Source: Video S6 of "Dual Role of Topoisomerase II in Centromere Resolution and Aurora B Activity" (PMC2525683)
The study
The authors deplete TOPO II, an enzyme that removes interlinks from DNA, by RNA interference in cultured Drosophila S2 cells, or inhibit it with drugs, and follow chromosomes, centromeres and spindle through mitosis.

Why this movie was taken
It shows a TOPO II-depleted S2 cell, 72 h after adding double-stranded RNA; a separate movie shows the control. The cell stably expresses GFP-α-tubulin (spindle microtubules) and CID-mCherry (centromeres). Chromosome arms are not labelled. Left: merge, tubulin green and CID red. Middle: tubulin in white, with coloured dots added by the authors; dots of one colour mark the CID pair they assigned to one centromere. Right: CID alone, white. Confocal z-stacks of ten sections cover 10 µm. The printed clock runs from -160 to 60 s, with 0 set by the authors at anaphase onset. The caption says one stack every 40 s, but the clock and 12 frames suggest about 20 s; this is unresolved. No scale bar is visible.

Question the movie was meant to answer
How are the centromeres positioned relative to the spindle microtubules and poles, and how do they move over time, when TOPO II is depleted?

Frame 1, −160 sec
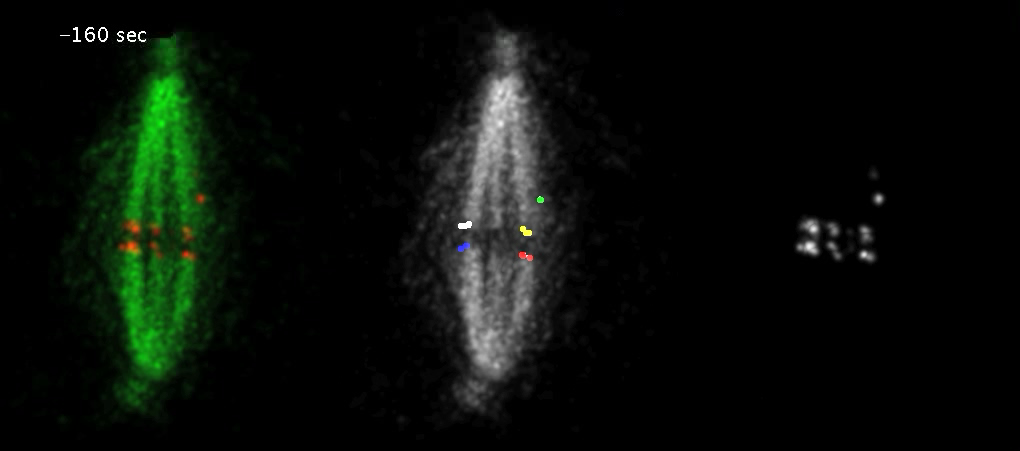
This cell is building up to chromosome segregation. Each replicated chromosome carries two sister centromeres, marked here by CID, the fly centromeric histone. Their kinetochores normally bind microtubule bundles (k-fibres) from opposite poles. This bi-orientation puts the linked sisters under tension until cohesin is cleaved and they part. TOPO II removes DNA interlinks left by replication, so its depletion tests whether entangled centromeres can still be held, pulled and separated correctly.

Now, 160 s before anaphase onset, the cell has a bipolar, focused spindle that looks close to metaphase, so TOPO II loss has not prevented its assembly. Thick tubulin bundles run from both poles and end near two rows of CID spots flanking a tubulin-poor equator, as expected of k-fibres ending at kinetochores. At least one centromere lies at the spindle's edge, displaced toward one pole, so alignment looks incomplete.

The two rows alone would suit ordinary bi-oriented sisters facing each other across the equator. The authors' dots instead pair neighbours within a row, placing both sisters on the same poleward side, which suggests syntelic attachment (both bound to one pole). With chromosome arms unlabelled, this frame cannot confirm that pairing; how the spots move together should help test it.

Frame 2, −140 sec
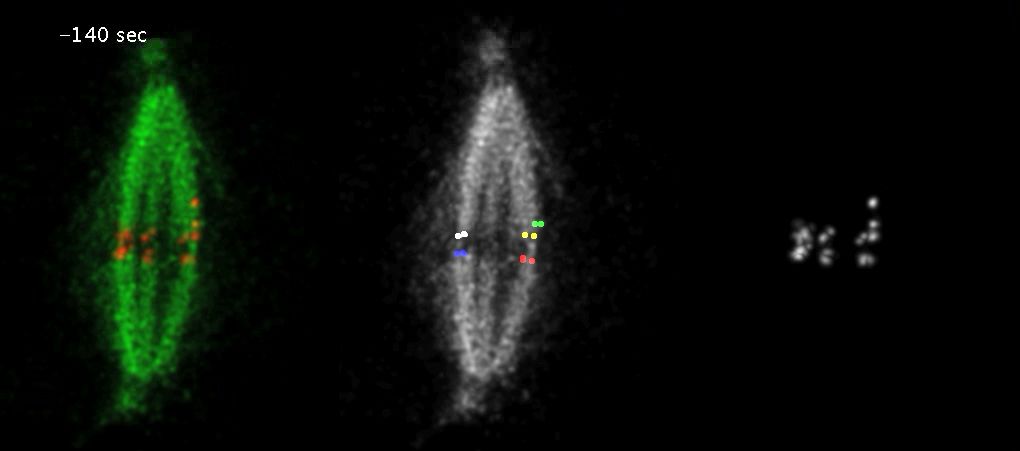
The spindle may still be congressing its last misaligned centromere. The authors' dots place the displaced centromere closer to the equator, just poleward of the main row, a shift about three times the drift of the whole spindle. It now lies against the outer microtubule bundle, and a second, brighter CID spot sits farther poleward. A faint spot was already poleward of it at −160 s, so both may have moved inward together. However, the new poleward spot lies almost where the original would be after spindle drift, and is about as bright, whereas the earlier faint spot would have had to brighten several-fold. It is therefore more likely that the original centromere barely moved and another appeared inward of it, with the label passing to the newcomer.

If the movement is real, it could come from kinetochore motors sliding along spindle microtubules, pulling from the opposite pole, or chromokinesin pushing on the unlabelled arms; none is visible here.

The two main rows stay apart across the tubulin-poor equator and the spindle remains bipolar, so linkage and k-fibre forces appear roughly balanced. Neighbours within each row stay close, which fits the authors' same-side pairing without proving it.

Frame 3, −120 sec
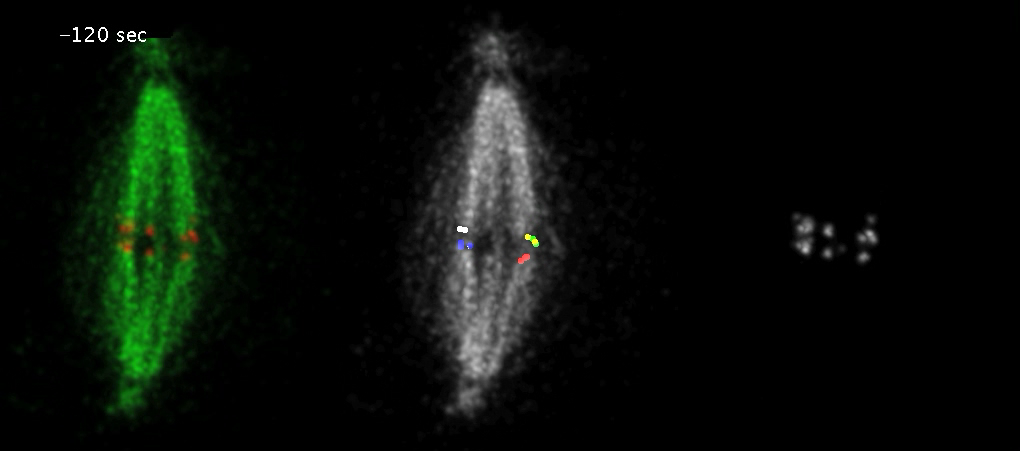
The late centromere nears the main row, though its congression looks unfinished. The authors' dots carry it away from the nearer pole until it overlaps a neighbouring pair in the same row, while that pair shifts much less. The CID spot that lay farther poleward is replaced by a fainter one nearer the equator but still poleward of the row. Both could therefore have moved inward by a similar distance, as if pulled or pushed as one chromosome. Alternatively, the outer spot left the detected volume and the inner one was relabelled. CID is about a third dimmer across the whole spindle at this moment, so part of the fading is not specific to that centromere.

The other centromeres shift only slightly. Both rows still flank the tubulin-poor equator at the ends of the thick bundles, and pole separation is steady, so force balance seems to persist without anaphase separation. The authors' pairs stay together on one side, still consistent with syntelic attachment. However, the newly arrived spots now crowd together, so which CID spots are true sisters is harder to judge here.

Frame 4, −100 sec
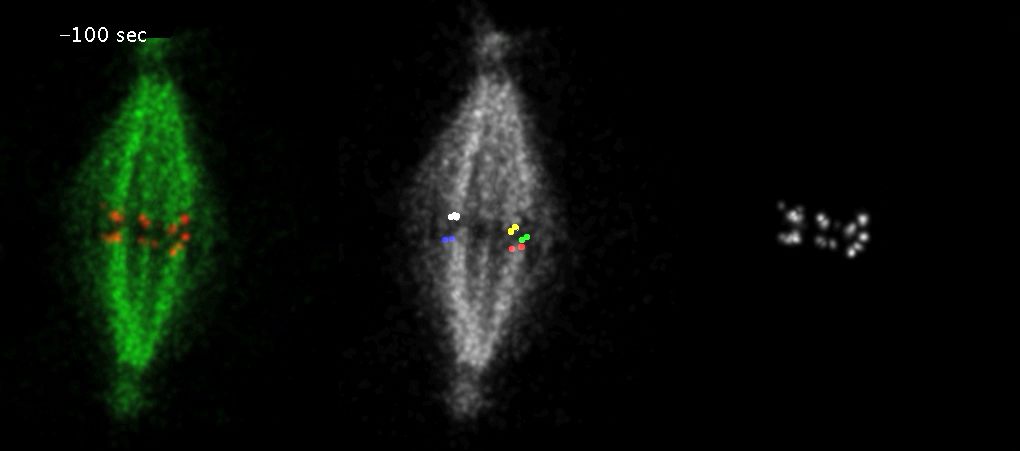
The spindle is still positioning one centromere near the equator. The authors' green and yellow pairs, which overlapped on one side, now separate: yellow shifts inward toward the spindle axis, while green comes to lie midway between yellow and red, level with the opposite row elsewhere in the spindle. Green itself barely moves in the cell; the whole spindle drifts the other way around it, and its displacement relative to yellow is no larger than that drift, only a few percent of spindle length. The crossing is therefore a small step that rests on the labels.

By the authors' assignment, two sisters reach the equator together without splitting, as expected if both follow one pole and their kinetochores are gaining microtubules from, or being pulled toward, the opposite one. Bi-oriented sisters should instead face opposite poles. However, a bright unmarked CID spot now faces green directly from the poleward side, where only a faint one lay before. The two could be an ordinary bi-oriented pair, or the spots may have been re-paired between frames.

Elsewhere the rows still flank the tubulin-poor equator at the bundle ends, and the poles stay about equally far apart. The force balance holds, with no anaphase separation.

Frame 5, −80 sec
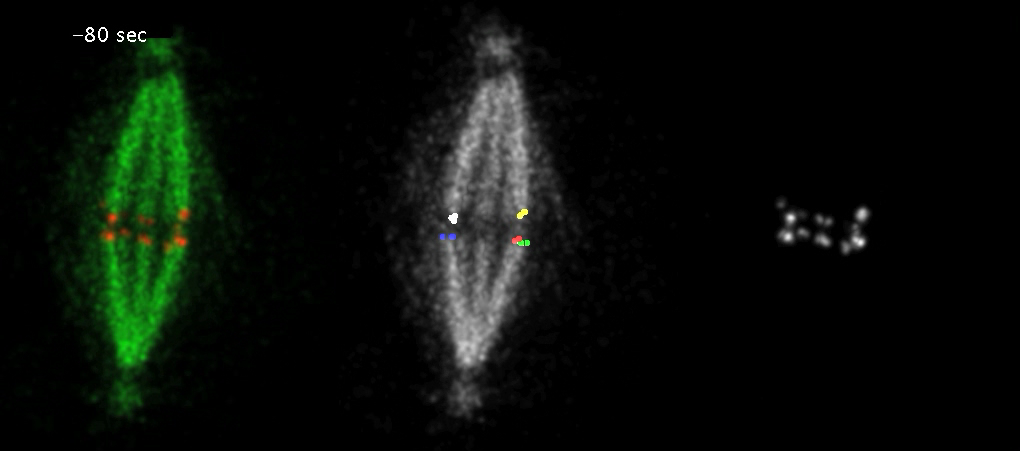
The spindle now holds most centromeres in a cleaner metaphase-like arrangement, with two rows at the facing ends of sharper k-fibres across a tubulin-poor equator. Alignment is not complete: a faint unmarked CID spot still lies poleward and to the outside of white, as it did at −100 s. Green completes its move across the equator and red shifts back toward the equator, so the two pairs now overlap at the same level. The authors' yellow pair returns poleward to the tip of its outer bundle, the largest shift of this interval. If the pairs are correct, yellow's sisters moved together toward one pole, as expected if both are pulled by k-fibres from that side.

However, yellow now sits on CID signal close to the bright, unmarked spot seen at −100 s, and signal at its former inner position has faded. A bright centromere may simply have stayed put while the labels switched, so the inward yellow movement in my last note, and perhaps green's crossing, are less secure.

White and blue still face each other with little movement, and pole separation is steady. Opposing forces therefore seem balanced, with cohesion, residual DNA interlinks or both probably resisting the pull; neither is visible here.

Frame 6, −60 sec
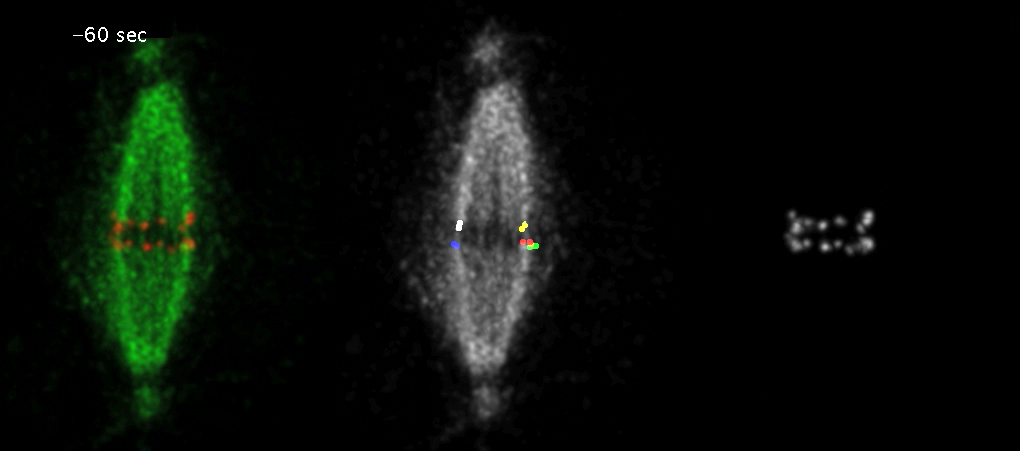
The spindle still holds metaphase force balance. It swings slightly as a unit, probably through astral microtubules pulling at the cortex, and both CID rows turn with it. Pole separation stays steady and the white-to-blue gap is unchanged, so anaphase separation has not started. The CID spots form two more even rows, as expected if k-fibre pulling is balanced by chromosome linkages. The inner bundles look less distinct, but a tilt out of focus could explain that as well as microtubule turnover.

The authors' yellow pair moves toward the equator, narrowing its gap to red. If tracked correctly, its two sisters again move together. However, bright CID signal remains poleward of the yellow dots, so the label may have passed to a neighbouring spot. Blue's two spots draw closer on the same side of the equator. They could be relaxing, or rotating relative to the view, but either way no blue sister faces the opposite pole, which keeps syntely plausible if the pairing is right.

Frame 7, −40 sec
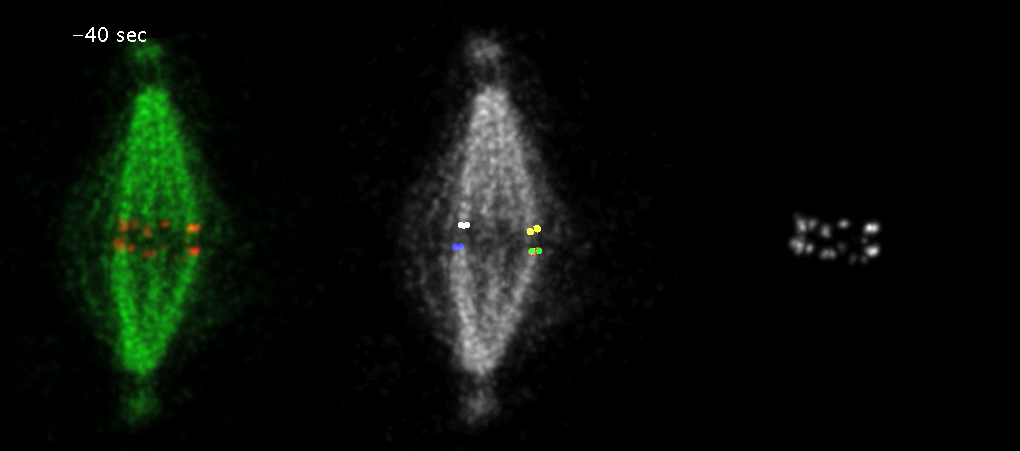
The spindle is still in metaphase force balance: pole separation is steady and the two CID rows stay about equally far apart, so linkages still hold 40 s before anaphase onset. Bundles ending at the outer centromeres look sharper, probably mostly a focus change.

The last clear stragglers appear to have joined the rows. The bright CID signal poleward of yellow and the faint spot poleward of white, both present at −60 s, are gone, and a bright spot now lies at yellow's position. Most of that spot's shift is drift of the whole spindle, so labels and spots coming to coincide explains it at least as well as an inward move. The authors' red pair moves toward its nearer pole, beyond the drift, and overlaps green, while yellow only follows the drift. The gap between yellow and red therefore widens by about half. This looks like facing centromeres being stretched apart by k-fibre pull after drawing together at −60 s, whether they are linked as true sisters or as entangled chromosomes, although labels moving between crowded spots could give the same result.

White's two spots turn from lying along the spindle axis to lying across it. If they are sisters, both now sit side by side at bundles from one pole, which fits syntely; neighbouring, unrelated centromeres could look the same.

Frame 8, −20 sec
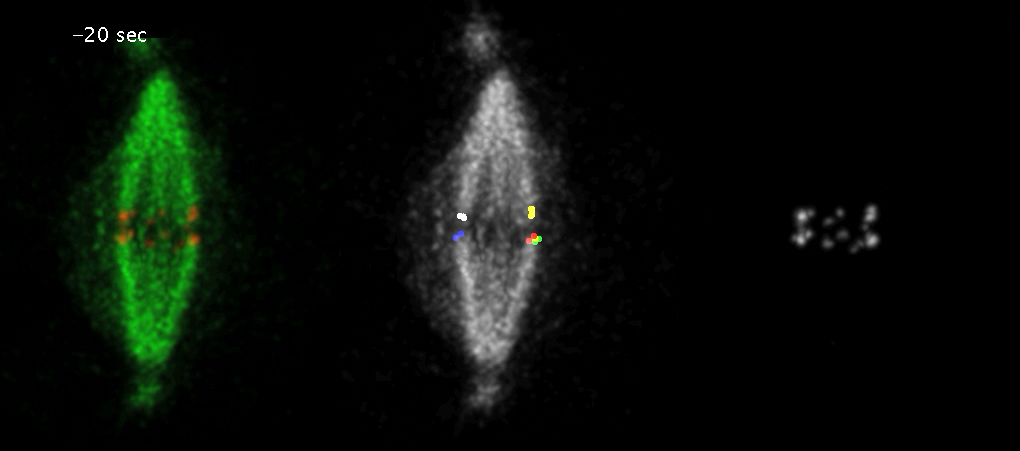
The spindle is still in metaphase, one frame before the authors' anaphase onset. It shifts as a unit within the cell, carrying both CID rows, while pole separation barely changes, so no spindle elongation or row-wide separation has begun. The tubulin spots beyond the focused poles are probably centrosomes. One now lies off the spindle axis, suggesting its link to the k-fibre pole is loose.

The main local change is at yellow. Beyond the shared drift, its centromere moves poleward, widening its gap to red and green, whereas white and blue stay about equally far apart. This reverses yellow's earlier inward shift, so oscillation or stretch under k-fibre pull is likelier than release of the linkage. Yellow's two spots also turn to lie along the spindle axis, both on the same side of the equator. If they are sisters, one pole pulls both, as syntely predicts. Green and red still overlap, leaving their pairing uncertain.

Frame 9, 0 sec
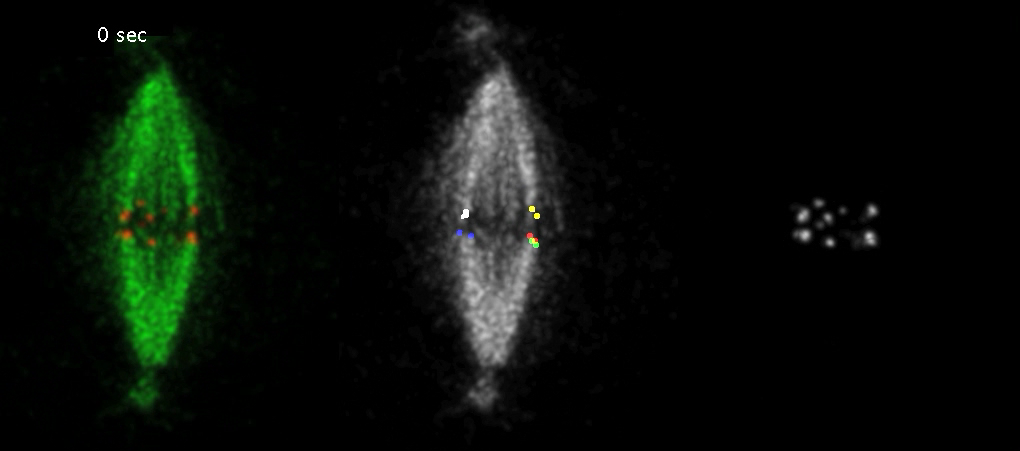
The cell is at the authors' anaphase onset, but its marked centromeres have not yet made a clear poleward move. The white-to-blue and yellow-to-red/green gaps are almost unchanged and pole separation grows only marginally. Cohesin cleavage may be starting, with linkages still resisting k-fibre pull, or this may simply be the last frame before movement becomes resolvable.

The small changes lie within the authors' pairs. Blue's dots spread across the spindle axis, and yellow's turn from lying along it to oblique, yet each pair stays on one side of the equator. If they are sisters, they may be loosening while still attached to the same pole, but rotation could look similar, and the CID signal at blue is not clearly resolved into two spots.

Among the unmarked inner centromeres, one CID spot now lies farther poleward while others remain near the equator. This could be early, uneven release, or a change of focus.

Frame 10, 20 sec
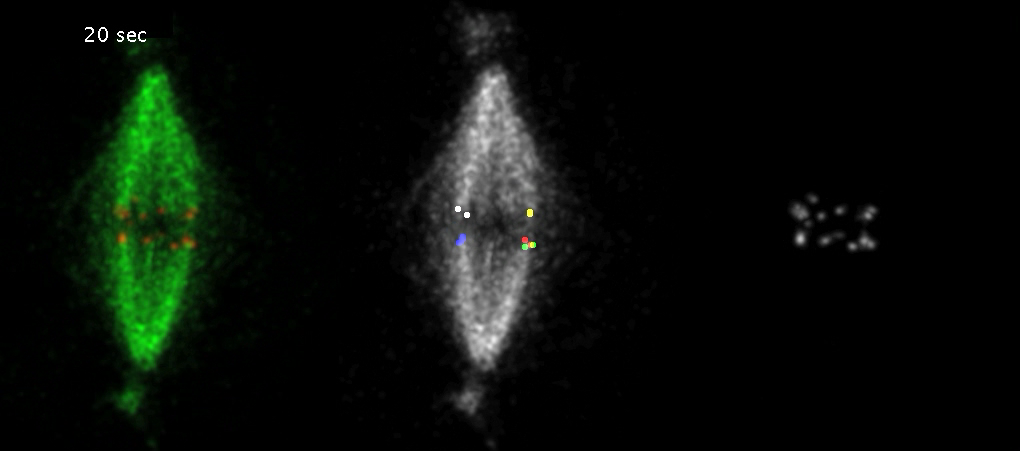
Anaphase separation is beginning, but unevenly. The authors' white and blue pairs now lie visibly farther apart, because both shift toward their own poles, blue slightly more. The gap between yellow and red/green hardly changes, and the inner rows hardly separate. Pole separation is also almost unchanged, so spindle elongation cannot explain the local change at white and blue. Cohesin is probably being cleaved, letting k-fibres pull on these centromeres. The slower ones may still be held by DNA interlinks, although normal timing differences could look similar.

Both blue sisters, as assigned, shift together, as expected if one pole pulls both. Blue's dots draw close again over one compact CID spot, so the loosening I suggested at 0 s was probably rotation or uncertain labelling. Yellow's dots also nearly coincide, although CID there looks double, so dot spacing is weak evidence for sister separation.

An inner centromere now caps a distinct thin tubulin bundle, probably its k-fibre.

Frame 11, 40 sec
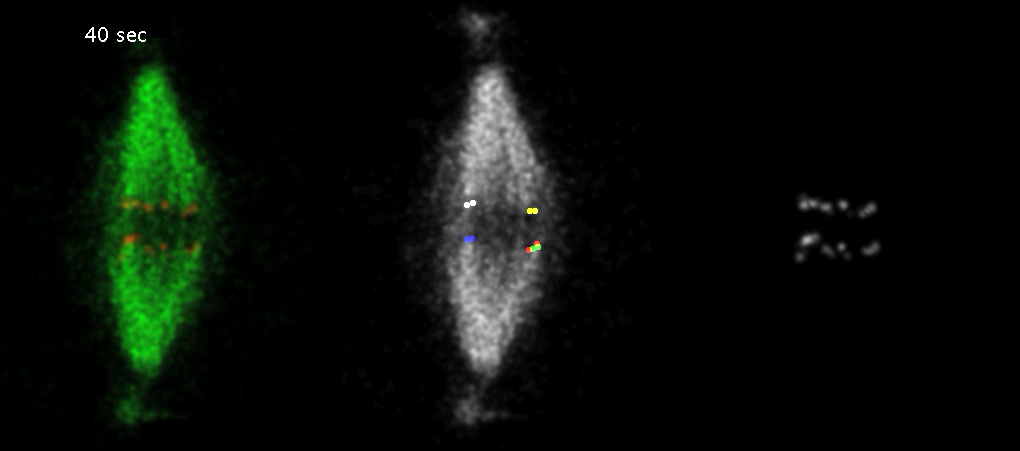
Anaphase is now under way across the whole spindle. CID forms two clean, facing rows, with none left in the tubulin-poor zone between them, so the inner centromeres have joined the outer ones in moving apart. Cohesin cleavage has probably removed most resistance at the centromeres. The rows part by about 40% in this interval, while the poles move apart by less than 2% of spindle length. That small elongation still accounts for nearly half of the widening; k-fibre shortening (anaphase A) probably supplies the rest.

White moves poleward this time while blue nearly holds still, whereas both had moved in the last interval. The yellow-to-red/green gap also widens, matching white-to-blue. This catch-up favours staggered release over the lasting hold by DNA interlinks I suggested at 20 s, although entangled, unlabelled arms could still trail behind.

Every marked pair stays within one row. If the pairing is right, both sisters go to the same pole, a missegregation expected from syntely. However, the rows mirror each other almost spot for spot, as ordinary sister separation would also produce, so this conclusion depends on the authors' tracking.

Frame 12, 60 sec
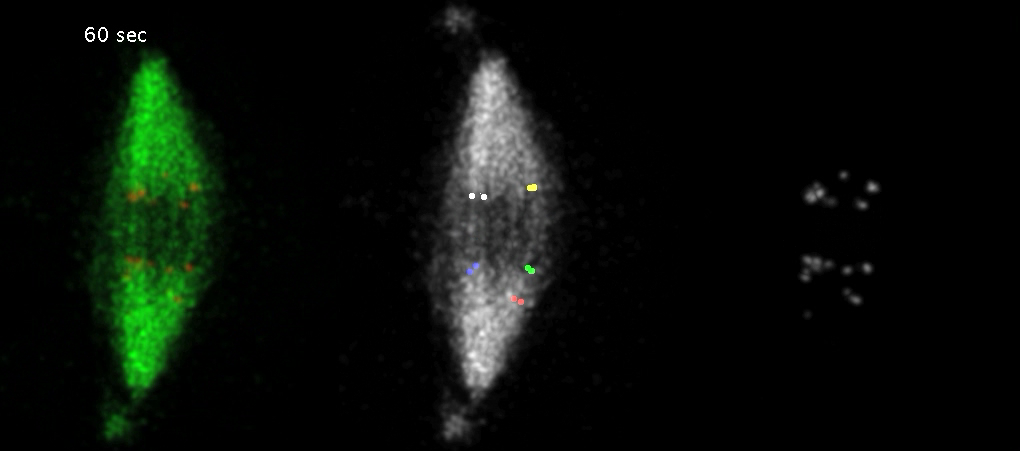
The spindle has entered rapid anaphase and is now elongating clearly. The white-to-blue and yellow-to-green gaps roughly double, while the poles move apart by about a tenth of spindle length, with white, green and blue hardly nearing theirs. In this interval, pole separation (anaphase B) therefore supplies roughly three quarters of the movement. In other S2 cells, chromosome-to-pole movement and spindle elongation usually run together (PMC3080273). Tubulin streaks now span the zone between the rows. These are probably interpolar microtubules, which kinesin-5 could slide apart. The tubulin spots beyond the poles, probably centrosomes, now lie well off the spindle axis, and one is separated from its pole by a nearly tubulin-free gap, so the focused k-fibre ends move as a unit without it.

The facing rows become uneven. Red pulls away from green and approaches its pole much faster, and unmarked CID spots lead on both sides. Uneven release of entangled DNA or differing k-fibre shortening could cause this, but red and green overlapped earlier, so swapped labels could distort their speeds.

Every marked pair stays on one side to the end, supporting syntelic missegregation if the assignments hold. Yet an unmarked CID spot behind yellow faces green, so ordinary sister separation remains possible.

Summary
In mitosis, k-fibres pull sister centromeres toward poles while cohesin, and any remaining DNA interlinks, resist. This TOPO II-depleted cell still has a focused, bipolar spindle at −160 s, with CID rows at k-fibre ends flanking a tubulin-poor equator. By the authors' dots, one displaced centromere moves inward by −120 s, reaches the equator at −100 s and lies level with red across it at −80 s, although spots were probably re-paired on the way. From −80 to 0 s, pole separation and the white-to-blue gap stay nearly constant, indicating metaphase force balance, while yellow and red draw together and apart. At 0 s no clear poleward movement is visible. At 20 s the rows begin parting unevenly, and by 40 s the equatorial zone is free of CID, probably because cohesin has been cleaved. From 40 to 60 s the spindle elongates by about a tenth, which supplies most of a doubling in row separation; tubulin streaks span the midzone. Chromosome arms are unlabelled, so lagging DNA cannot be assessed.

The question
Partly answered. CID rows sit at k-fibre ends on either side of the equator throughout metaphase, with small shifts, then move poleward (20–60 s). The authors' pairs mostly stay on one side. Green is the exception, with both its spots placed across the equator together between −100 and −80 s. At 60 s white and yellow lie toward one pole, and blue, green and red toward the other. If the pairing is right, sisters are syntelic and missegregate together. In the labelled control (Video S1), dots of one colour instead face each other across the plate and go to opposite poles. Yet the tubulin/CID control (Video S5) also shows two mirrored rows, so the rows here do not by themselves reveal syntely. The difference rests on the pairing, and overlaps and probable label switches from −140 to 0 s weaken it.

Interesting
1. Tubulin spots, probably centrosomes, lie beyond the focused poles throughout. One is already off-axis at −160 s, the other clearly so from −20 s, and both are well displaced at 60 s. Similar spots sit beyond the poles in a cell with no stated TOPO II treatment (Video S7), so the spots themselves are probably not due to TOPO II loss; their displacement might be. Test: measure centrosome-to-pole distance with a centrosome marker in many control and depleted cells.

2. The facing rows keep a nearly constant gap from −100 to 0 s, even though the assigned pairs look syntelic. Entangled, non-sister chromosomes might be coupled across the equator; ordinary sister cohesion explains it as well. Confidence is low. Test: label one chromosome's centromere, then cleave cohesin artificially with and without TOPO II.

3. Centromere separation is not obviously held back. The row gap triples by 60 s here, but only about doubles by 60–80 s in the one control compared (Video S5), where some centromeres also lag. Red outpacing green at 60 s is therefore weak evidence for residual interlinks, and earlier label overlap weakens it further. Single cells and the unresolved frame interval limit this comparison. Test: image histone and CID at faster intervals in many cells, and cut any trailing DNA with a laser.

